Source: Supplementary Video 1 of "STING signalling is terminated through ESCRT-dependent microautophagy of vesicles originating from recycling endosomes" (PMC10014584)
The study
The authors use mouse embryonic fibroblasts (MEFs) to ask how STING, a transmembrane protein needed for the type I interferon response to cytosolic DNA, is handled inside cells after it is activated, using live imaging, electron microscopy and gene knockdown.

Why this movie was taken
It follows STING together with a recycling endosome marker in living cells. The cells are Sting−/− MEFs stably expressing mRuby3-STING (the tagged STING replaces the missing protein) and TfnR-EGFP (transferrin receptor, used as a recycling endosome protein). They are stimulated with DMXAA, a membrane-permeable STING agonist. Airyscan super-resolution microscopy, one image per minute after stimulation. Three panels of the same field: left, mRuby3-STING in grey; middle, TfnR-EGFP in grey; right, merge with STING in magenta and TfnR in green. The printed clock, read as hours:minutes, runs from 00:00 to 01:59. Scale bar 10 µm.

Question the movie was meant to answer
Does the distribution of STING change after DMXAA, and how does it relate to that of TfnR over time?

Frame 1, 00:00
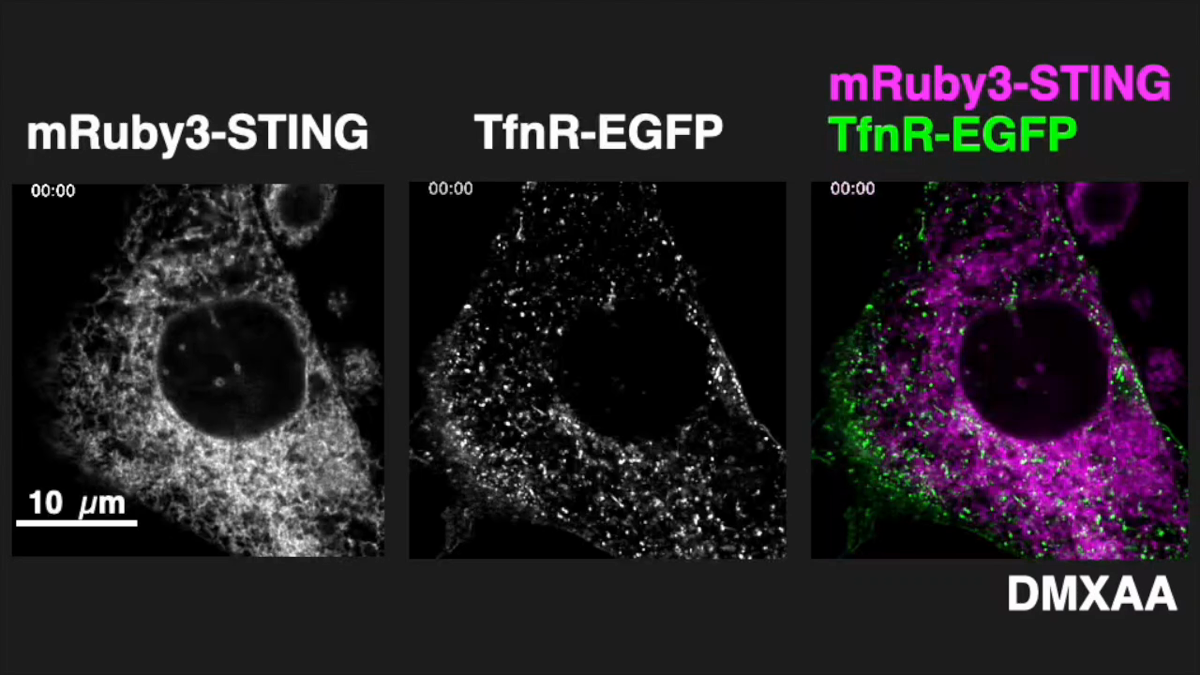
STING is at rest in the ER of this fibroblast: mRuby3-STING fills a fine cytoplasmic network and rims the nucleus, as expected for a protein in the ER and the nuclear envelope continuous with it. A few STING-positive spots and a short streak within the nuclear outline are probably infoldings of that envelope. No compact STING cluster stands out beside the nucleus, so the agonist has not visibly acted yet.

TfnR marks a separate pathway. The receptor carries iron-loaded transferrin in from the surface, and recycling endosomes return it. Here TfnR-EGFP sits in many scattered puncta and a few short tubules, with fainter signal along the thin cell margin that is probably plasma membrane. The two proteins are largely apart, and TfnR dominates at the edge, where the ER is sparse. Where they coincide, the dense ER may simply lie next to endosomes, closer than the microscope can separate.

From other work, DMXAA binds mouse STING directly, bypassing the DNA sensor cGAS. STING then leaves the ER for the Golgi, activates TBK1 and IRF3 around the trans-Golgi network to induce type I interferon, and is finally degraded in lysosomes. The movie tests whether STING enters TfnR-positive membranes on the way, and for how long.

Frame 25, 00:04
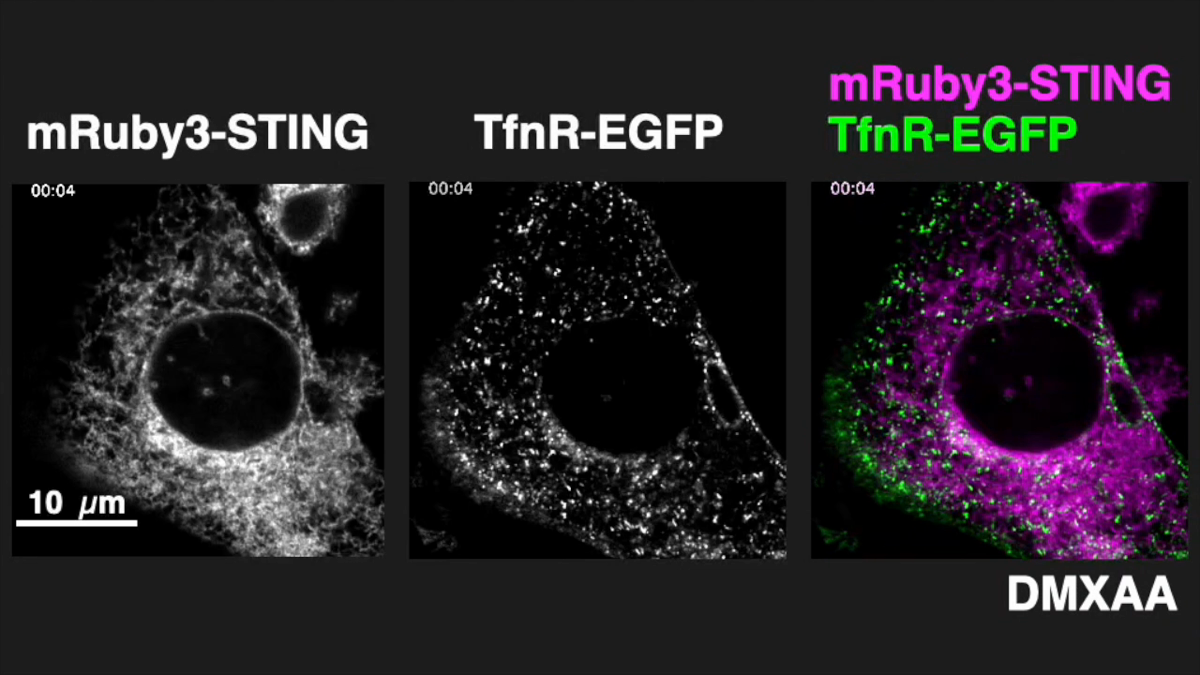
STING is still mostly in the ER four minutes after DMXAA, but a first fraction may already be moving. mRuby3-STING keeps its cytoplasmic network and nuclear rim, with no scattered STING vesicles. On one side of the nucleus, though, a STING patch strengthens minute by minute, from about 1.5 to 1.8 times the outer ER, and hazy TfnR signal also gathers there. A steady rise suits early arrival at the Golgi better than a momentary flicker. This region was dense with ER from the start, however, so local ER crowding is not excluded. From other work, STING that has bound its ligand leaves the ER in COPII vesicles (PMC10511044), and that step should only be beginning. The more open-looking mesh elsewhere may reflect a small focus shift.

TfnR endosomes keep rearranging between minutes, as expected of ongoing traffic, and remain largely separate from STING. Between the nucleus and the nearby cell edge, TfnR now outlines a STING-free space, probably a large endocytic vacuole or a membrane fold, with no clear link to STING activation.

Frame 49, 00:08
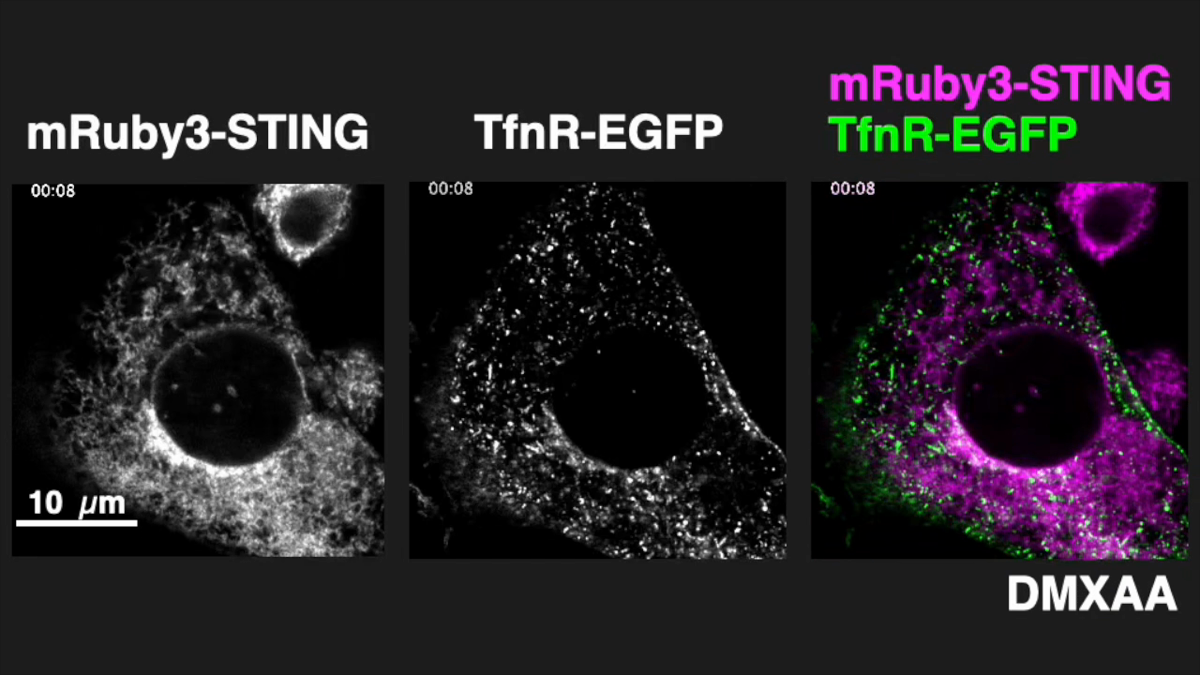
STING is probably starting to reach the Golgi region. The patch hugging one side of the nucleus has persisted minute by minute and now stands out more clearly from the surrounding ER, so focus flicker is a less likely explanation than it was at 00:04. Most STING is still in the ER mesh, as expected if activated molecules leave gradually through COPII carriers. Without a Golgi marker, local ER crowding is not excluded. No scattered STING vesicles have appeared.

Hazy TfnR signal shares the patch, but this probably reflects crowding: in many cells, recycling endosomes cluster near the Golgi and centrosome. The overlap therefore does not yet show STING entering TfnR membranes, and peripheral TfnR puncta remain largely separate.

The TfnR-outlined space beside the nucleus widened, then narrowed and closed by 00:08, leaving TfnR puncta along that margin. A shrinking vacuole or a closing membrane fold would fit; STING shows no obvious involvement.

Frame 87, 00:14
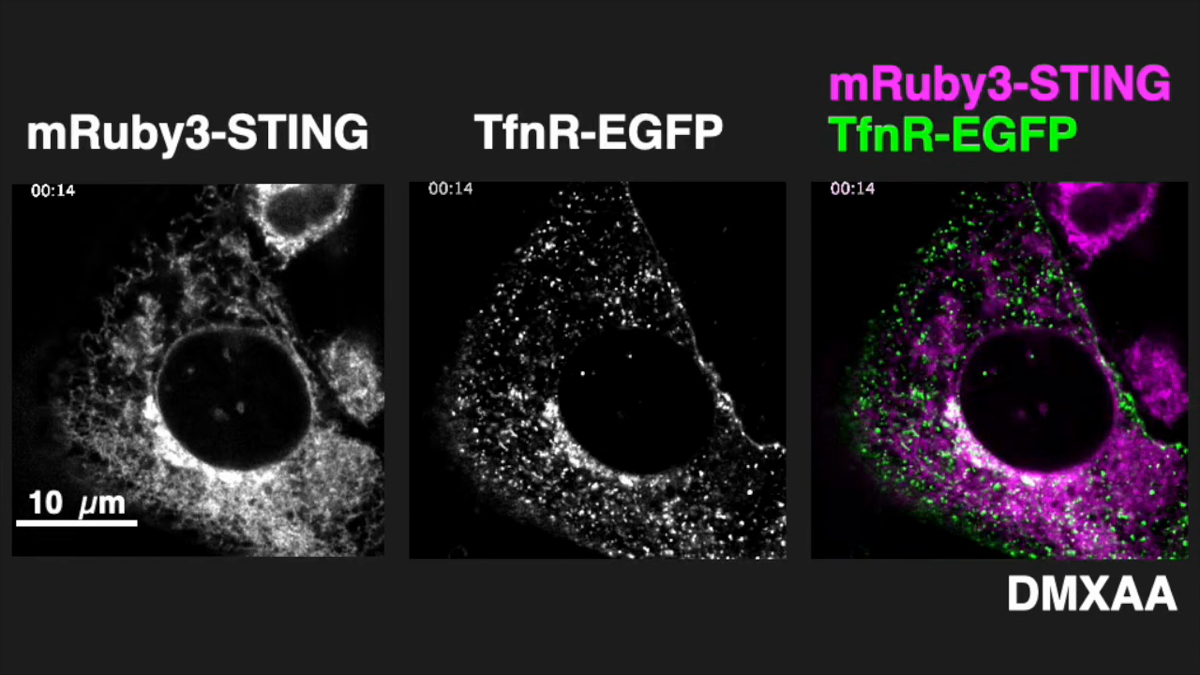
STING is now very probably collecting at the Golgi. The patch hugging one side of the nucleus brightened gradually after 00:08 and by 00:14 is a compact, lumpy crescent, clearly brighter than the ER around it. That fits activated STING arriving faster than it leaves. Much STING still occupies the ER mesh and nuclear rim, so export is partial, and STING has not yet spread into scattered vesicles.

TfnR also concentrates in this crescent, most distinctly at 00:14. Bleed-through is unlikely, because neighbouring cells bright in STING show almost no signal in the TfnR channel. Recycling endosomes are probably packed against the Golgi, and some TfnR may lie in Golgi membranes. A focus shift may have sharpened both signals in the last minute, and overlap here still cannot show that STING has entered recycling endosomes. Peripheral TfnR puncta remain largely STING-poor.

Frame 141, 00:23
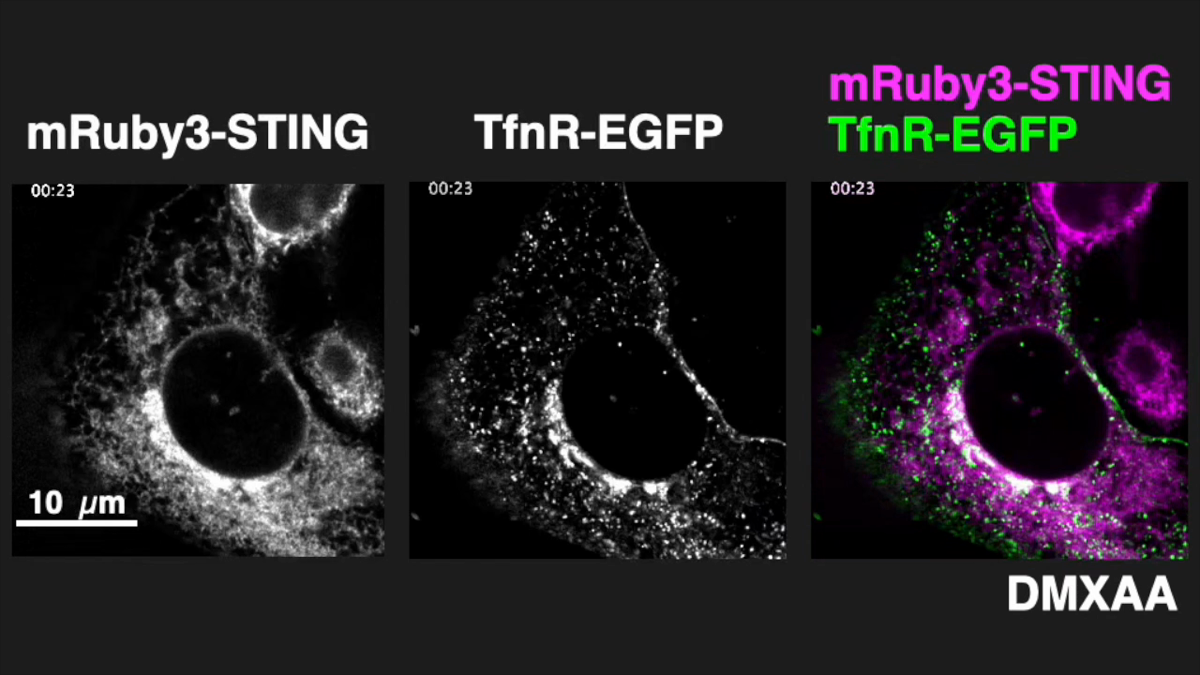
STING keeps accumulating in what is very probably the Golgi. The crescent against the nucleus has persisted through this interval and by 00:23 has thickened into a bright, fairly continuous band, while the ER mesh and nuclear rim still hold much STING. Delivery from the ER therefore seems to continue without emptying it, and exit from the Golgi is not yet visible: no STING-bright vesicles stand out in the periphery.

TfnR changes more clearly. Its fine perinuclear specks merge into thick, elongated clumps within the STING crescent, most distinct from about 00:18 onward, so the sharpening at 00:14 was not just a momentary focus shift. Recycling endosomes may be gathering around the Golgi, or TfnR may be accumulating in Golgi membranes. Either would bring TfnR close to activated STING, but whether they share a membrane is unresolved. Peripheral TfnR puncta remain largely STING-poor. They look somewhat sparser by 00:23, perhaps through inward movement, though the neighbouring cell's changing cross-section suggests that the focal plane or cell height also shifted.

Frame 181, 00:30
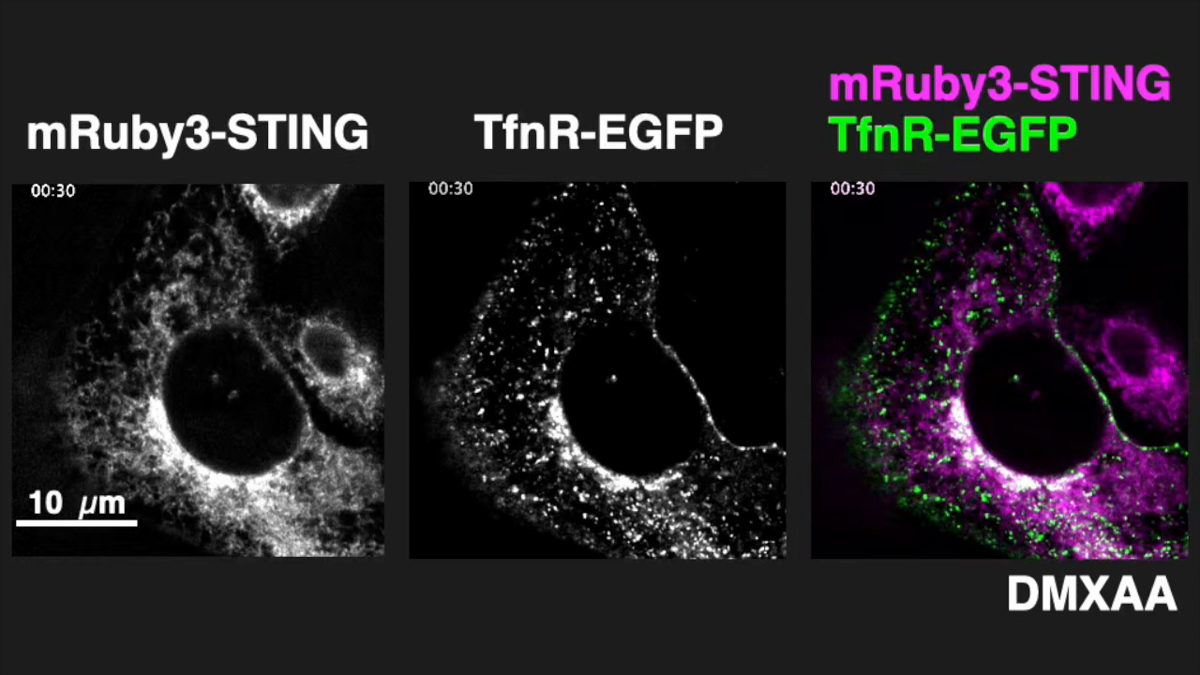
STING is still accumulating at the presumed Golgi, so arrival probably continues to exceed exit. The mRuby3-STING crescent already looks fully bright, but that hides the change because its brightest parts are saturated: relative to the outer ER it climbs from about 2.9-fold to 3.4-fold over these seven minutes, as the ER mesh dims. Bleaching alone would dim both together, so this fits continued transfer out of the ER, although cell movement or focal drift may contribute. Much STING remains in the mesh and nuclear rim. From other work, TBK1 gathers on the trans-Golgi network from about 18 minutes after DMXAA (PMC10511044), so STING could be signalling now, although signalling is not visible here.

The neighbouring cell also gathers STING in one bright patch beside its nucleus by 00:30, probably its own Golgi accumulation. It shows almost no TfnR-EGFP there, so STING does not bleed into the TfnR channel.

TfnR keeps concentrating in the main cell's crescent, while its thick clumps give way to a more continuous, granular band. The clumps were therefore probably a changing arrangement of crowded endosomes, or of Golgi-associated membranes, rather than lasting fusion. Peripheral TfnR puncta remain numerous, and most lack obvious STING. Sustained proximity still does not establish that STING has entered recycling endosomes.

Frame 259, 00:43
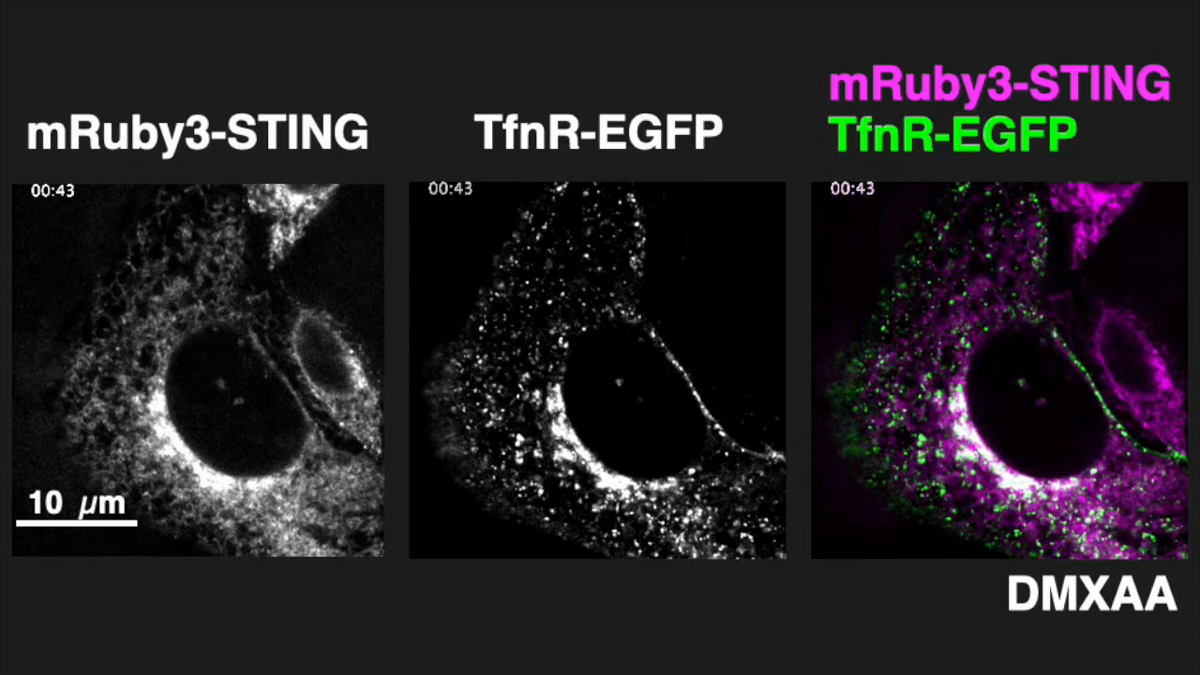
Activated STING keeps concentrating at the presumed Golgi, with little sign of exit. The mRuby3-STING crescent rises from about 3.4 to 4 times the outer ER by 00:36 and then roughly levels off. Small minute-to-minute changes in its apparent breadth around 00:42 do not amount to narrowing. The ER mesh between nucleus and cell margin fades relative to the crescent, consistent with continued export. Bleaching alone would dim both, although focus drift could contribute, and the ER is clearly not empty. Arrival and exit may therefore be nearing balance, but saturation of the brightest membranes could hide slow growth.

Outside the crescent, distinct STING spots remain rare, about one per 100 µm² of cytoplasm. A few small spots toward the cell edge carry both proteins, but TfnR endosomes overlying STING-rich ER could look the same.

TfnR endosomes between the crescent and the margin look larger and brighter from about 00:36, then partly finer again by 00:43, perhaps through transient clustering or fusion. TfnR stays dense within the crescent, and puncta close to the nucleus now coincide with STING more often than chance predicts. Distant puncta coincide no more often than chance. Any contact between STING and recycling endosomes is therefore concentrated near the Golgi rather than throughout the endosomal system.

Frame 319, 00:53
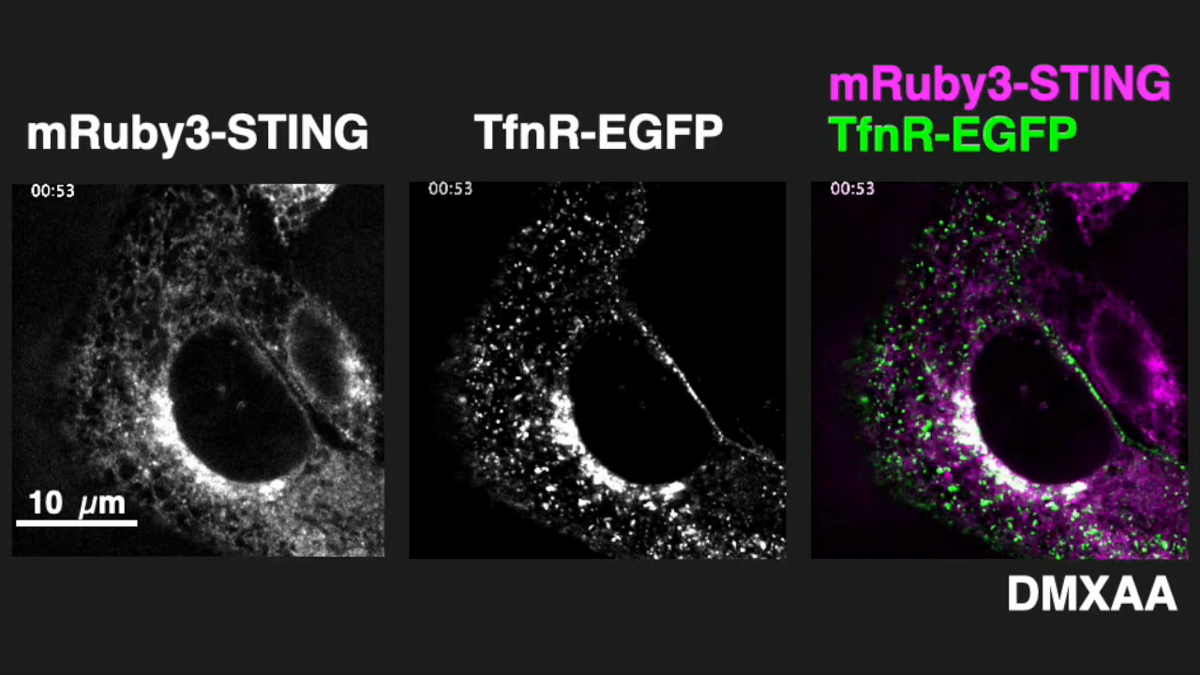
STING is now beginning to appear in vesicles outside the presumed Golgi, while most of the activated pool stays there. From about 00:48, distinct mRuby3-STING spots in the cytoplasm become two to three times more frequent than in the preceding minutes. Roughly half coincide with TfnR, against about one fifth expected by chance. This is the first good evidence that some STING outside the crescent lies on or against recycling endosomes, probably after leaving the trans-Golgi network, although their origin is not tracked. The spots are still few, and most distant TfnR puncta lack obvious STING.

The crescent remains broad and about four times brighter than the outer ER, so early exit has not visibly drained it. By 00:53 its edge and lower arm look lumpier, and TfnR follows much the same clumps. The two proteins may occupy the same or tightly apposed membranes, perhaps where the trans-Golgi meets recycling endosomes, though shared membrane remains unproven.

The neighbouring cell keeps the STING patch it already had beside its nucleus at 00:30, supporting a similar Golgi accumulation there. TfnR-EGFP is barely detectable in it, probably because expression is low.

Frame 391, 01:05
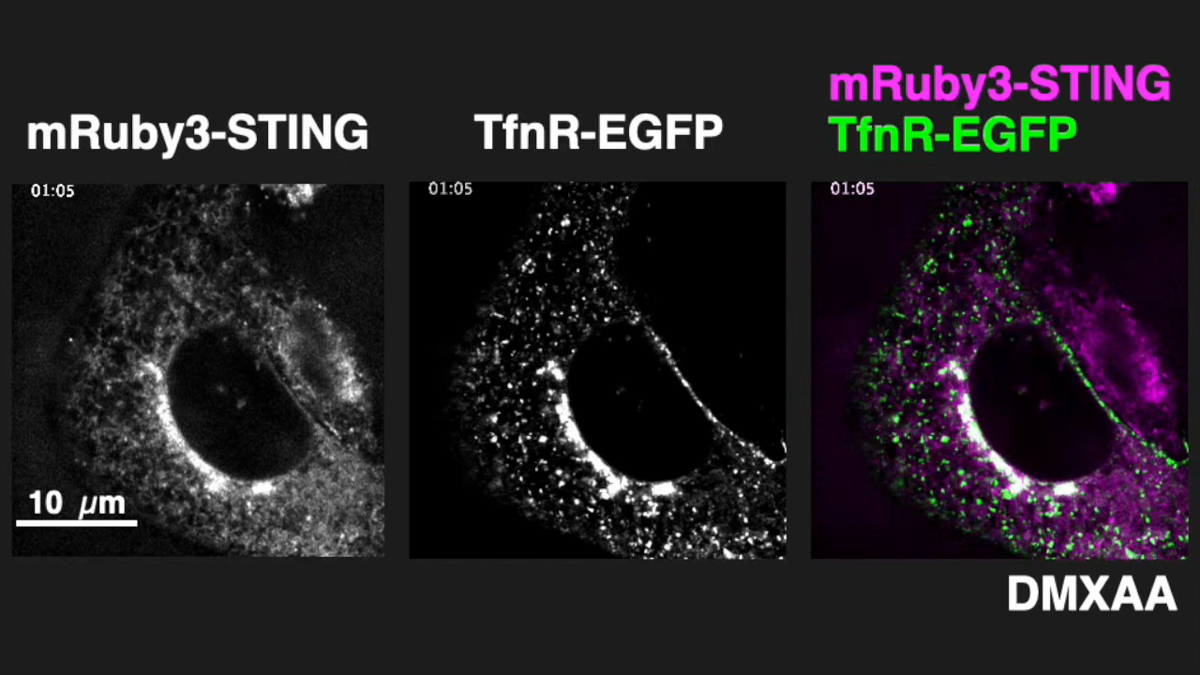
Activated STING is still held beside the nucleus, but the membranes carrying it are drawing into a tighter ribbon. The mRuby3-STING crescent stays broad until about 00:59, then narrows gradually; by 01:05 it is a thin, bright band along the nuclear envelope, with its upper end hooking into the cytoplasm. TfnR narrows over the same minutes and follows nearly the same outline, hook included. This parallel remodelling makes chance overlap less likely and favours shared or tightly tethered membranes, probably where the trans-Golgi meets recycling endosomes, though the images cannot separate the two. A changed focal section could explain part of the thinning, since the neighbour's nuclear rim blurs meanwhile. Relative to the outer cytoplasm the band stays about four times brighter, so it is compacting more than emptying.

Cytoplasmic STING looks grainier and less net-like by 01:05, and the small bright spots seen since about 00:48 persist at a similar density. About half still coincide with TfnR, which fits post-Golgi vesicles passing through or docking beside recycling endosomes. They are too few to show dispersal, and most peripheral TfnR puncta remain STING-poor. The neighbour's STING patch persists, supporting its own Golgi accumulation.

